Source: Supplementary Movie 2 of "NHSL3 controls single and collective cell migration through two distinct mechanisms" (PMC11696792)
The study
The authors use MCF10A cells, an untransformed epithelial line from human breast, to test what NHSL3, a member of the Nance-Horan Syndrome protein family, does when cells migrate singly or as a sheet. They remove NHSL3 by siRNA or CRISPR/Cas9 knock-out and track the cells.

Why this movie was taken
It compares single-cell migration in three lines, side by side. Left (Par): parental MCF10A cells. Middle (NHSL3 KO1) and right (NHSL3 KO2): two independent knock-out clones that express no NHSL3. Cells were seeded on fibronectin-coated dishes and filmed by transmitted light with a 10x objective; there is no fluorescent marker. Blue lines are the tracks of individual cells followed by manual tracking; not every cell is tracked. Images were taken every 10 min; the clock at lower right is in h:min and runs from 00:00 to 07:20. Scale bar 20 µm.

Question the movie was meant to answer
Does loss of NHSL3 affect how single cells migrate, in the shape of their paths or their speed?

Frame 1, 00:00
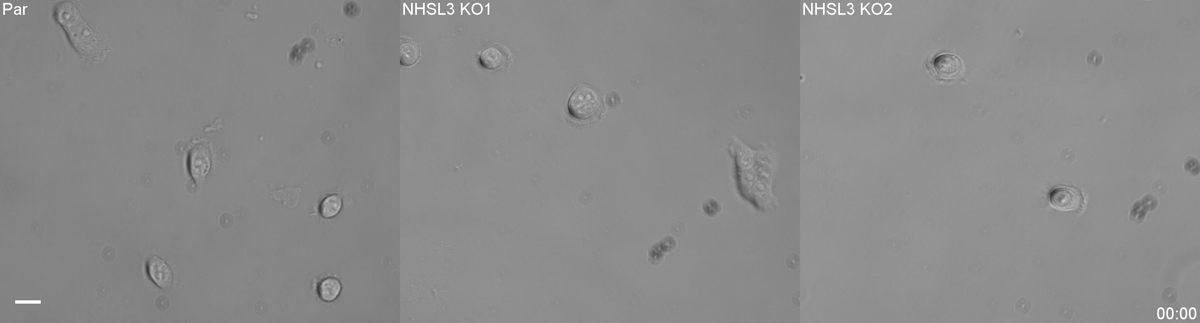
Each MCF10A cell here is a crawling epithelial cell without neighbours to hold it in a sheet. Integrins grip the fibronectin, and at the leading edge Rac1 activates the WAVE complex, which switches on Arp2/3 to build branched actin and push out a flat lamellipodium. Myosin II contraction then pulls the body and rear forward. Path shape depends on how long one front stays dominant, and speed on how well protrusion, adhesion and retraction are coupled. In other work, relatives such as NHSL1 bind the WAVE complex and affect how cells migrate, so NHSL3 is a plausible regulator of the same machinery. Losing it could change how long a front lasts, how fast the cell moves, both, or neither.

At the start, cells in all three lines are attached but vary in spreading. Some parental cells are already elongated or teardrop-shaped, with a tapered end that is probably a rear. The enlarged KO2 cell has a tall body at one end and a thin, ruffled crescent at the other, so a cell without NHSL3 can still form a lamellipodium-like protrusion and an asymmetric shape. The broad KO1 patch may be several touching cells. No tracks exist yet, so direction and speed remain unknown.

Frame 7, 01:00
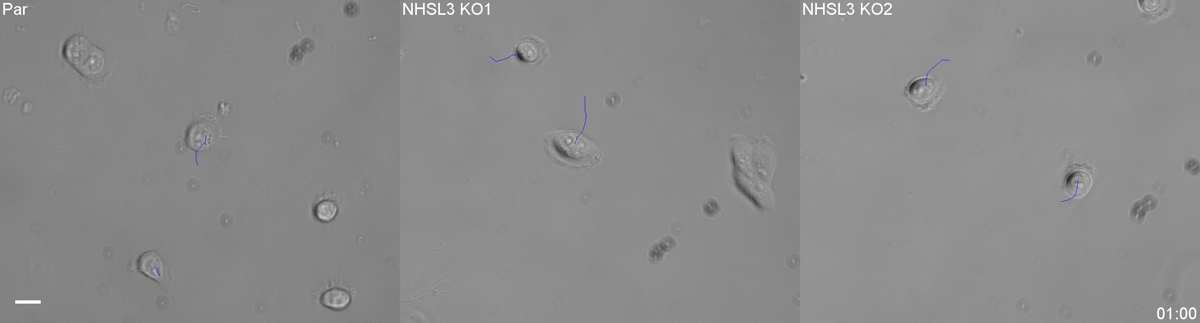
Front-rear polarity now drives movement in all three lines, and NHSL3 is clearly not needed to start it. Both tracked KO1 cells follow their ruffled lamellipodia: the smaller keeps its front on one side for the hour, while the larger broadens across its direction of travel behind a wide crescent and curves gradually. This suggests Arp2/3-driven protrusion stays concentrated along one edge, with myosin II probably bringing the body and rear forward. The lower KO2 cell turns as its crescent shifts round the body, so its front seems to pivot rather than collapse and re-form.

The two tracked parental cells advance away from their tapered ends, supporting the earlier guess that these are rears. The knock-out cells mostly travel farther, but so few cells over one hour cannot establish a speed difference. The long parental "cell" has shortened into two lobes and may be a touching pair rather than one elongated cell.

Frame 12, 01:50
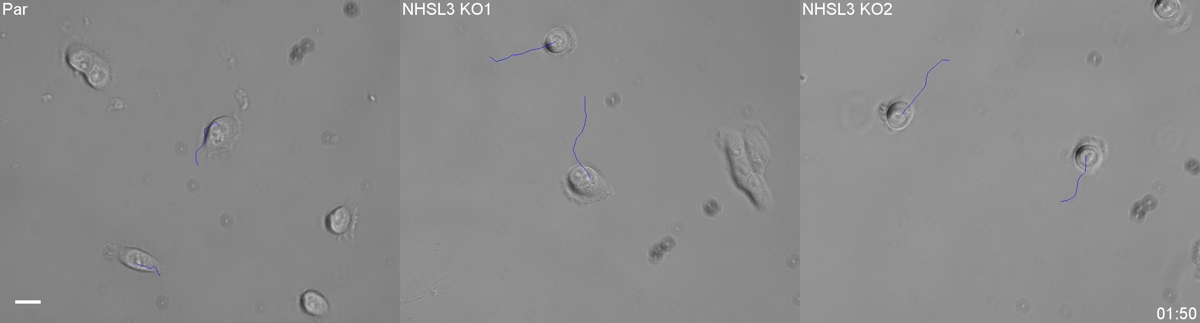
A front can move around a cell lacking NHSL3 without being lost. The larger KO1 cell pulls in one flank at about 01:20, leaving a smooth, steep edge there, while its ruffled lamellipodium concentrates on the opposite flank. Its track bends that way, and by 01:50 the protrusion has spread back along the leading side. Probably Rac1-WAVE-Arp2/3 activity shifted along a continuous edge while myosin II contraction made the abandoned flank a rear. The smaller KO1 cell and upper KO2 cell keep a steadier heading, so loss of NHSL3 does not force constant turning.

Parental cells are polarizing too: the lower tracked one stretches between a ruffled front and tapered rear, and an untracked rounded cell opens a fan on one side and begins to shift. The tracked parental cells still gain less ground than most knock-out cells, consistent with faster migration without NHSL3, but later polarization or slow rear release could also explain it in so few cells.

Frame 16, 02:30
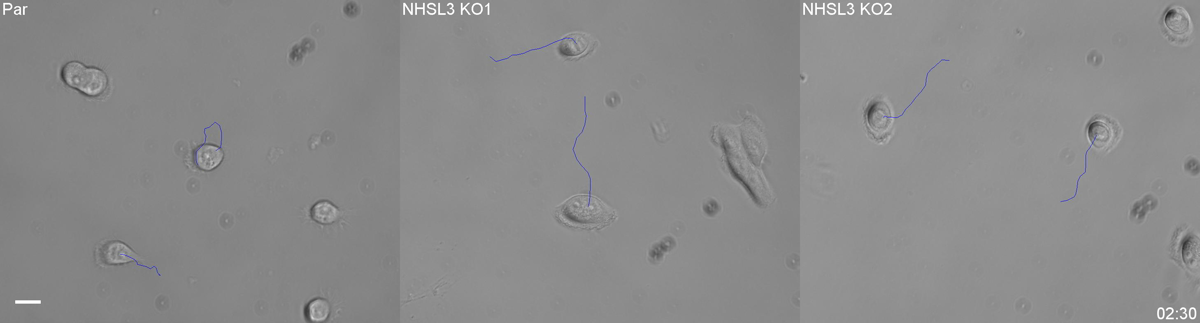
A parental cell now reverses its polarity. The upper tracked cell turns back beside its outbound path, stretches, and leaves a thin tail on the side that had been advancing. Between 02:20 and 02:30 the tail lets go and the body becomes compact, with a ruffled edge on the opposite side. Probably protrusion there was lost and myosin II contraction turned the old front into a rear, held briefly by adhesions. The untracked parental cell also loses its fan and moves away from it, so I was wrong to treat that fan as its emerging front. The lower tracked parental cell keeps its heading, so reversal is not universal.

Knock-out cells turn without reversing. The larger KO1 cell widens across a nearly straight path, and the right-hand KO2 cell keeps advancing as its crescent slides round one flank. The other KO2 cell turns and broadens behind a new leading side. This fits more durable fronts without NHSL3, though one parental U-turn cannot establish it.

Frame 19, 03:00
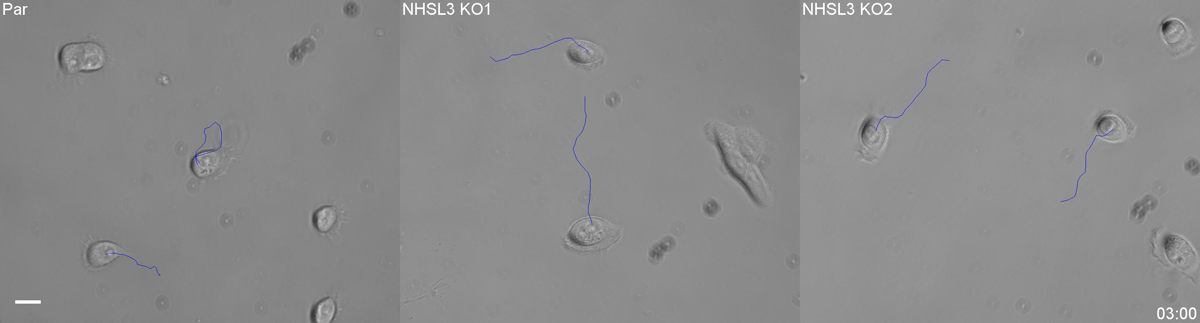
Parental cells spend much of their movement undoing earlier steps, while tracked knock-out cells redirect without doubling back. The upper tracked parental cell closes a loop near its starting point, then spreads a ruffled edge on the opposite side by 03:00. Two untracked parental cells shift one way and back with little net gain. Probably, their fronts do not hold Rac1-WAVE activity long enough to commit the body to one direction.

Turns without NHSL3 can still be sharp. The right-hand KO2 cell broadens at 02:40 into two protruding corners; its body then follows the corner pointing sideways, perhaps because that side outcompetes the other for actin regulators. The upper KO1 and left KO2 cells also bend, whereas the larger KO1 cell keeps its heading.

The lower tracked parental cell advances almost as far as some knock-out cells, so this interval supports different path shapes more than a clear speed difference, in only a few cells.

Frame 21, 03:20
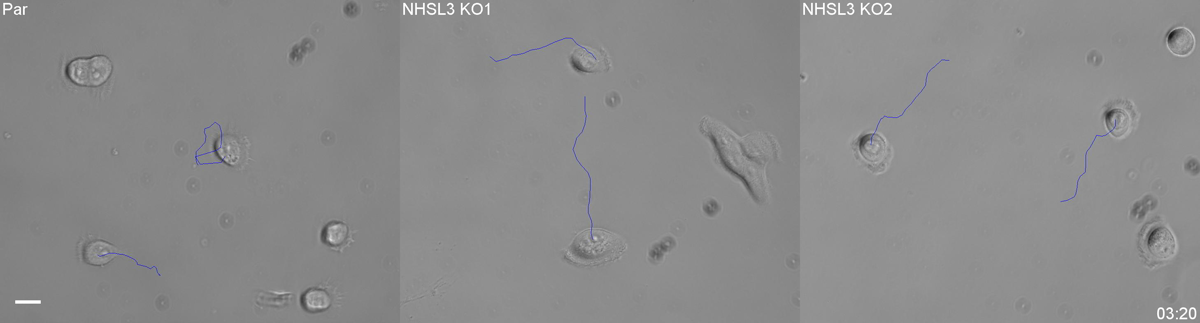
The upper tracked parental cell reverses again: its body follows the ruffled edge that was opposite its previous heading at 03:00, recrosses its own path, and covers most of that ground by 03:10. The former front probably became the rear as Rac1-WAVE activity switched sides. The lower parental cell keeps its polarity, but its advance fades and has almost stopped by 03:20.

Knock-out fronts keep rotating instead. The right-hand KO2 cell's crescent slides from its flank to a new side and the body bends after it, while an untracked KO2 cell advances behind a broad ruffled lamellipodium. The upper KO1 cell briefly compacts, then spreads again toward its earlier heading. The four tracked knock-out cells gain only about 6–12 µm in these 20 minutes, little different from their pace in the half hour before, while the reversing parental cell covers about 20 µm. A cell that keeps changing ends can therefore crawl fast, so path shape still separates the lines better than speed.

Another untracked KO2 cell loses its lamellipodium and becomes a smooth sphere by 03:20, probably rounding for mitosis, though detachment is possible.

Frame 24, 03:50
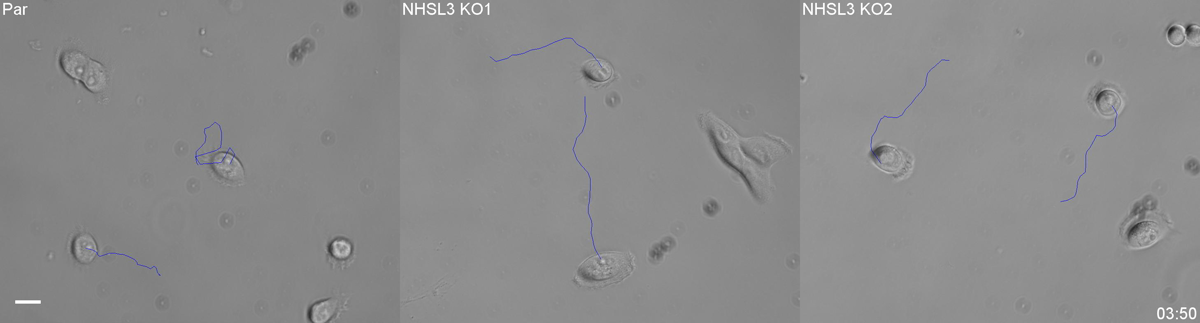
The untracked KO2 sphere was a cell in mitosis: between 03:40 and 03:50 it becomes two smaller rounded bodies side by side, most likely through cytokinesis. That rules out simple detachment and shows that this NHSL3-null cell can round up and split.

The right-hand KO2 cell shows how its front can turn. At 03:30 its protrusion is split between two sides; the ruffle on one flank then disappears while the other grows into a crescent that the body follows. Probably the two patches competed for Rac1-WAVE activity and one won, so its fronts do not turn only by sliding. The left KO2 cell also turns, stretching behind a new ruffled side, while the larger KO1 cell advances steadily behind its wide lamellipodium.

The upper parental cell extends its run to 03:30, loses that ruffled front by 03:40 and hooks back. The lower parental cell resumes its old direction and gains 10–13 µm, about as much as the upper KO1 cell. Paths still differ more clearly than speed.

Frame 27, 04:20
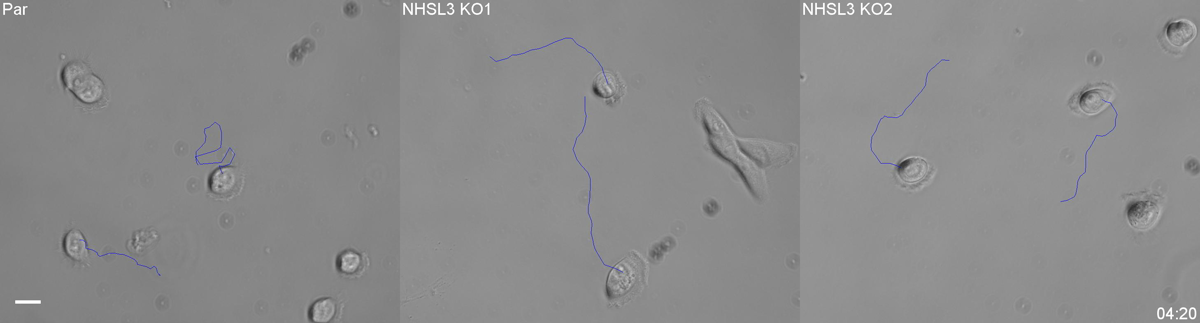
The larger KO1 cell gives up its long, nearly straight run without losing its front. Its broad lamellipodium swings from the leading edge to one flank by 04:00, widens into a fan at 04:10, and the body then advances that way, so Rac1-WAVE activity probably relocates along a continuous edge. The right-hand KO2 cell also curves on as its crescent moves round.

The left KO2 cell shows the cost of rear adhesion: it stretches between front and tail at 04:10, then becomes compact and jumps forward by 04:20, probably because myosin II contraction broke the remaining integrin attachments. Its speed is therefore limited partly by rear release.

The upper parental cell drifts back until 04:10, builds a ruffled edge on the opposite side, and moves toward it by 04:20. The lower one gains only 7–8 µm.

Both daughters of the KO2 division stay together. By 04:00 they lean against each other, and by 04:20 they sit side by side with a faint boundary between them and a ruffled edge on the free side. Respreading thus begins within 10–30 minutes of cleavage without NHSL3, and the sisters are probably still linked by the remains of the cleavage furrow.

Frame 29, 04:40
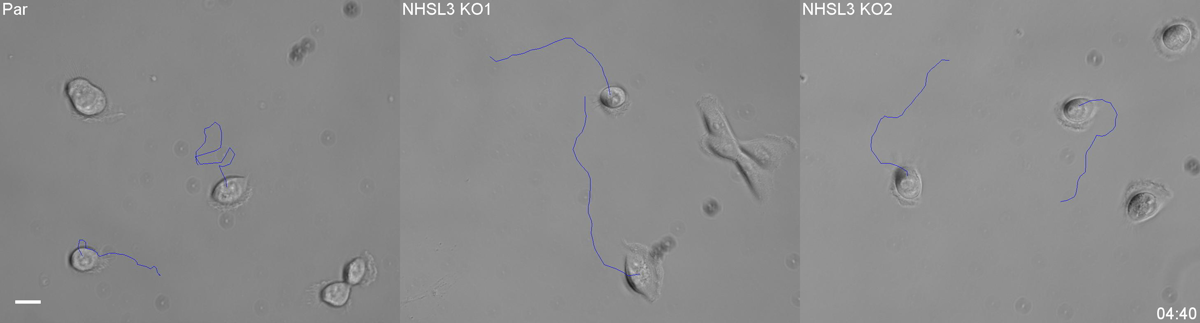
Both parental cells and knock-outs can return toward where they came from, but they do it differently. The lower parental cell, which had crept in one direction for hours, now reverses: a ruffled edge appears on its trailing side by 04:30, and by 04:40 the compact body has slipped back that way. Protrusive activity has probably changed ends, as in the upper parental cell, so reversal is not one cell's quirk. That upper cell keeps its new heading and draws in a thin tail after 04:30.

The right-hand KO2 cell instead completes a wide U-turn along an arc, its crescent still sliding from the leading edge toward one flank. The untracked KO2 cell below swings a broad lamellipodium round its body with little displacement, so a persistent front alone does not ensure travel. The upper KO1 cell loses most of its ruffle yet keeps roughly its earlier pace.

Two untracked parental cells meet by 04:40, so neighbour contact may now influence their paths. The long-touching parental pair near the field edge tightens: the waist between its two bodies disappears, probably as the cells pull over or against each other.

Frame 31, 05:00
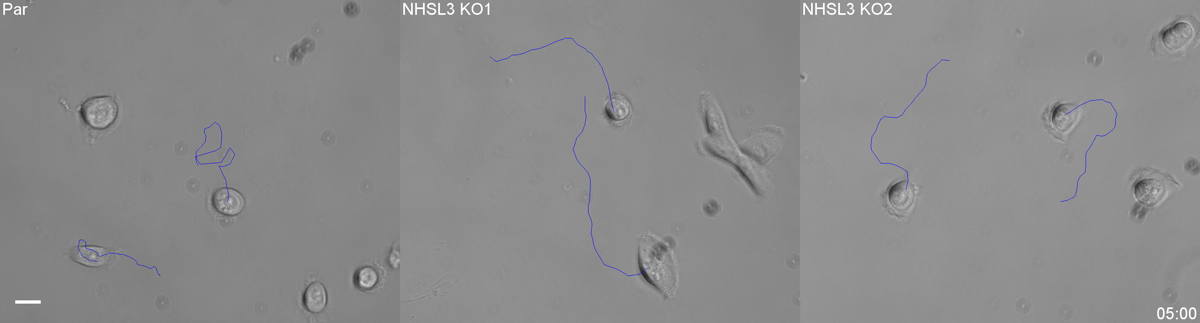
Contact between the two untracked parental cells proves brief. At 04:40 each has ruffles on its free side; by 04:50 they have separated, and most of their movement apart falls in those ten minutes. This resembles contact inhibition of locomotion, known in other cell types, in which Rac1 activity falls at the contact and protrusion is favoured on the free side. Fronts that already faced apart, or a weak adhesion giving way, could explain it as well.

The older parental pair does the opposite. Its two bodies, once divided by a clear boundary, draw into a single round outline by 04:50, shortening from about 48 µm at 04:30 to 38 µm. Probably one cell has climbed onto the other or is being enclosed by it, so contact does not always end in separation here.

The lower tracked parental cell commits to its reversal: it flattens, stretches along its old path and re-enters it by 05:00. The upper one loses its ruffles, becomes compact and slows.

The KO2 cells keep their crescents. In the left cell the crescent slides to the opposite flank and the body then bends after it, while the right cell curls steadily past its U-turn. The larger KO1 cell advances slowly, broadside to its travel, and the upper KO1 cell moves on at a similar or slightly faster pace, so gains overlap across the lines.

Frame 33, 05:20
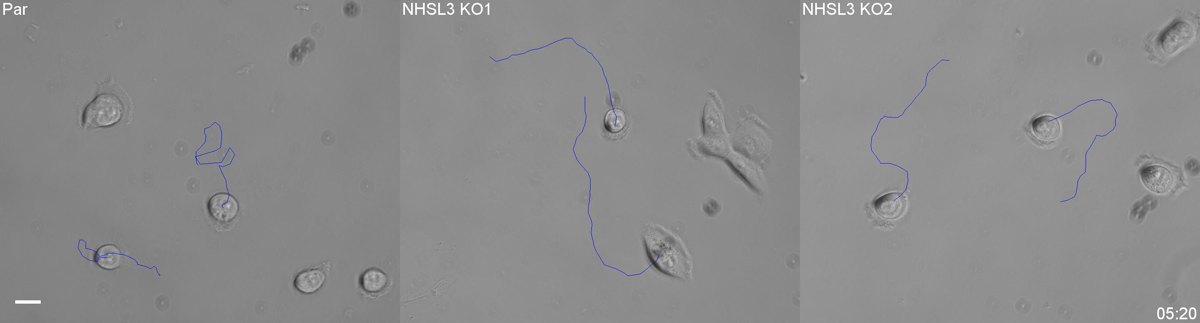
Protrusion and retraction are now well coupled in the right-hand KO2 cell. It stops curling and runs almost straight, its rear rounded and its ruffled crescent held on the leading side, so a rotating front can settle without NHSL3. The left KO2 cell bends again behind its crescent. The untracked KO2 cell, whose front earlier swung round with little travel, creeps toward its broad ruffle, though that ruffle is becoming two corners.

Parental polarity is still being reassigned. The lower tracked cell draws in its stretched ends by 05:10, probably through myosin II contraction and adhesion release, then keeps retracing its outbound path as a compact body, almost as far as the tracked KO2 cells go. The compacted parental pair now polarizes as one unit, with a fan by 05:20 opposite a tapered end; whether it will follow that fan is uncertain.

The upper parental cell stretches, re-rounds and gains only about 5 µm. The upper KO1 cell also stretches and re-rounds but gains 8–11 µm, and the larger KO1 cell advances 11–13 µm broadside. The retracing parental cell lies within the knock-out range, so speed still does not separate the lines here.

The KO2 sisters remain joined side by side and lengthen together, with ruffles at their two free ends.

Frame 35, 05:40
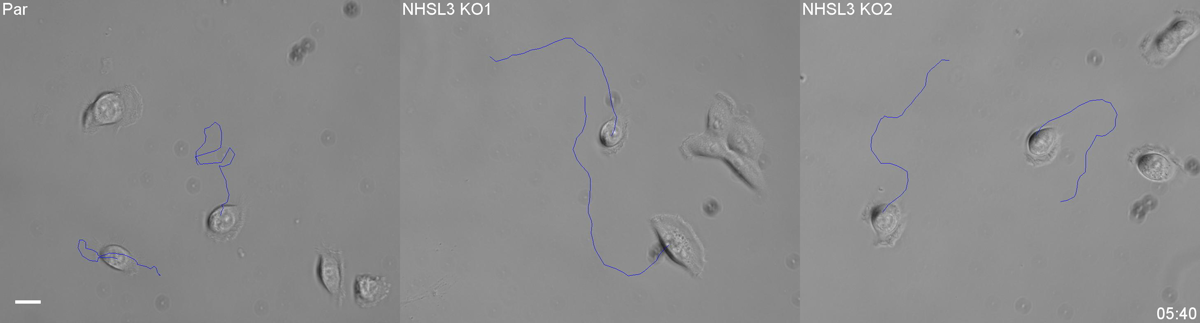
The larger KO1 cell now couples a wide front to a contracting rear. Its lamellipodium fans out by 05:30 while the opposite edge bunches inward, and by 05:40 that rear is smooth and steep, probably flattened by myosin II contraction as Arp2/3-driven growth holds the front. The body creeps steadily the same way. Both tracked KO2 cells turn again as their ruffles move to new sides, so the right-hand cell's straight run was only a pause.

Parental cells can keep a heading too: the upper tracked cell re-forms its ruffle and resumes its earlier course, and the lower one continues retracing its path. The compacted parental pair holds a broad fan, but its tapered tail stays put and its body hardly shifts, probably held by rear adhesions.

The two parental cells that separated after contact approach again by 05:30, so any contact repulsion was short-lived. The KO2 sisters, still touching, stretch into an elongated body with ruffles at both free ends, and a shallow waist forms between them. Displacements overlap between the lines.

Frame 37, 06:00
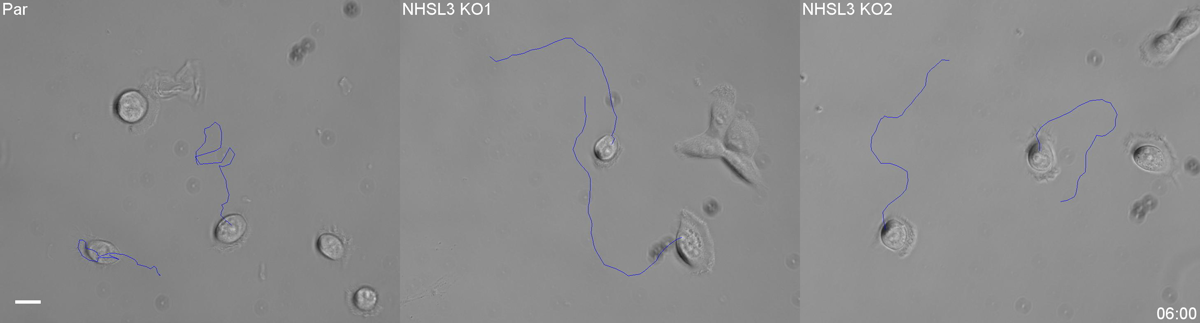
Parental polarity is reassigned again while a KO2 front simply rotates. The lower tracked parental cell stops retracing its path, flattens and stretches by 05:50, then pulls itself together and slips back toward its earlier turning point by 06:00, a second reversal. Its dominant front has probably changed ends again, with myosin II contraction releasing what had been the leading side. In the left KO2 cell the crescent slides from one side to the adjacent flank, and the body goes first one way, then the other, following the front.

The compacted parental pair does follow its fan: its tail retracts by 05:50 and the body advances, supporting the idea that rear adhesion held it. It then becomes nearly round as the fan shrinks. The two nearby parental cells compact and move apart again, consistent with repulsion, though contact is not clear.

The larger KO1 cell advances steadily behind its wide lamellipodium. The two KO2 sisters now pull apart into distinct lobes with a narrow waist: each has its ruffle on the free side, so they are probably crawling in opposite directions about two hours after cleavage.

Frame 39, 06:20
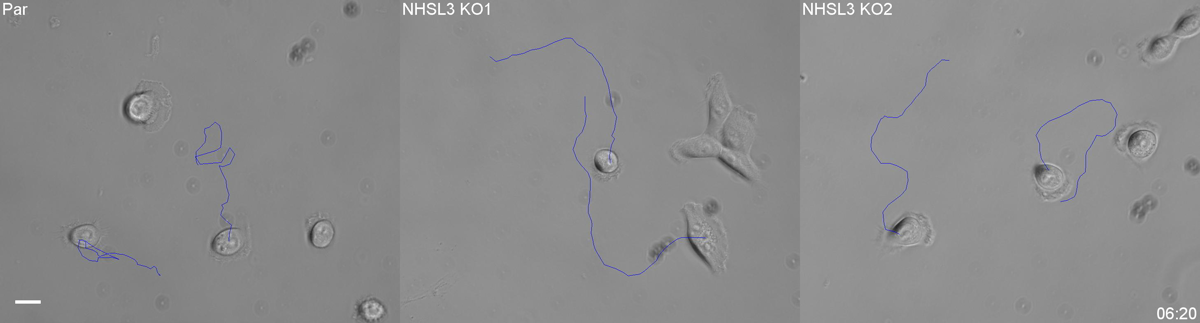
The right-hand KO2 cell has nearly returned to its starting point without reversing polarity. Its body keeps following a ruffled crescent, which gathers along the lower leading side as flank ruffles fade, so a lasting, rotating front can still produce little net displacement. The left KO2 cell turns sideways: it spreads between a ruffled front and a broad, tethered rear at 06:10, then draws much of the rear in by 06:20, probably through myosin II contraction and adhesion release. The untracked KO2 cell also retracts its trailing fibres and now follows its shifting lamellipodium.

The lower parental cell completes its second reversal by 06:10, reaching its old turning point, then flattens and leaves that path sideways, about 20 µm in all. The upper one keeps its heading and pace. The two untracked parental cells separate further, one after pulling in a tapered tail. In the compacted pair a tall round body now stands over one side of a flat, ruffled sheet, fitting one cell perched on or partly inside the other.

Both KO1 cells move on behind their ruffles. Only a thin strand now joins the KO2 sisters, probably the intercellular bridge left by cytokinesis, stretched as they crawl apart; a remaining cell-cell junction is possible.

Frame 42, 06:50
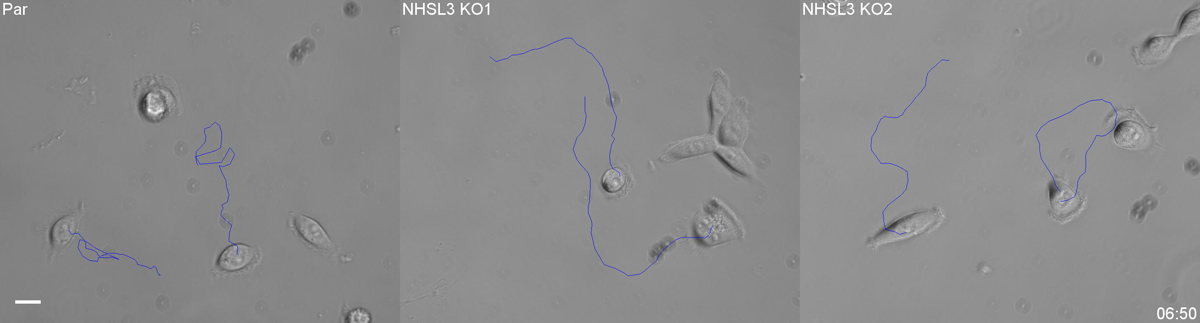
The right-hand KO2 cell closes its loop over its starting point by following one lasting, rotating front. Its crescent holds the leading side while the body narrows to a teardrop by 06:40, so myosin II contraction is probably pulling against a rear that releases slowly. The left KO2 cell loses that front-rear coupling: it stretches into a spindle with two pointed ends by 06:40 and nearly stops, probably because opposite ends protrude or adhere in balance. Loss of NHSL3 therefore does not guarantee a single dominant front.

The larger KO1 cell draws in its long flanks by 06:50, becoming compact behind a forward edge, while the upper one bends its path slightly.

The lower parental cell moves on sideways, then stretches across that new heading; the upper one keeps its course. An untracked parental neighbour turns from round to spindle-shaped with little net gain. In the compacted parental pair the tall body stays seated on the spread one, whose lamellipodium extends around it.

The KO2 sisters stay joined although the nearer one ruffles on its free side. The strand narrows and lengthens as it does so, so it probably bears tension, most likely as a late cytokinetic bridge.

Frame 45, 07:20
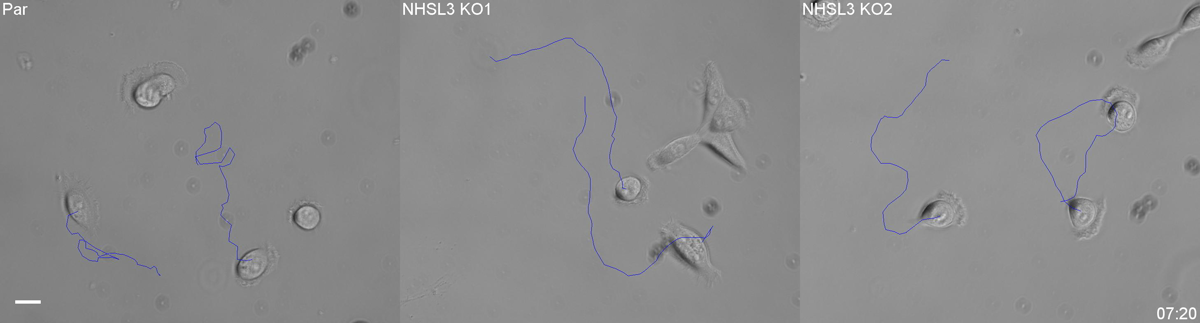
The larger KO1 cell now reverses, so doubling back is not confined to parental cells. It loses its forward ruffle by 07:10, protrudes around its former rear, and by 07:20 lies stretched back over its own path. Rac1-WAVE activity has probably changed ends, so fronts without NHSL3 can collapse too.

The left KO2 spindle resolves by 07:00: its trailing tip lets go and the body jumps behind one ruffled front, gaining about 30 µm in the half hour, probably through myosin II contraction. The right KO2 crescent slides to the adjacent flank and carries the cell past its loop, while the upper KO1 cell creeps steadily on.

Both tracked parental cells turn gently and gain about 15–20 µm, at least as much as the upper KO1 cell. The untracked parental spindle draws in its ends between 07:10 and 07:20 and becomes nearly round, with short ruffles on one side, probably another stretch-and-release cycle. The compacted parental pair opens again into two lobes under one broad lamellipodium, so any enclosure was not complete. The KO2 sisters are still joined by their strand.

Over the movie, knock-out paths are smoother but scarcely longer: track lengths are about 205–260 µm in parental cells and 215–270 µm in knock-outs. This suggests greater persistence rather than clearly greater speed, but two tracked cells per line cannot settle either.

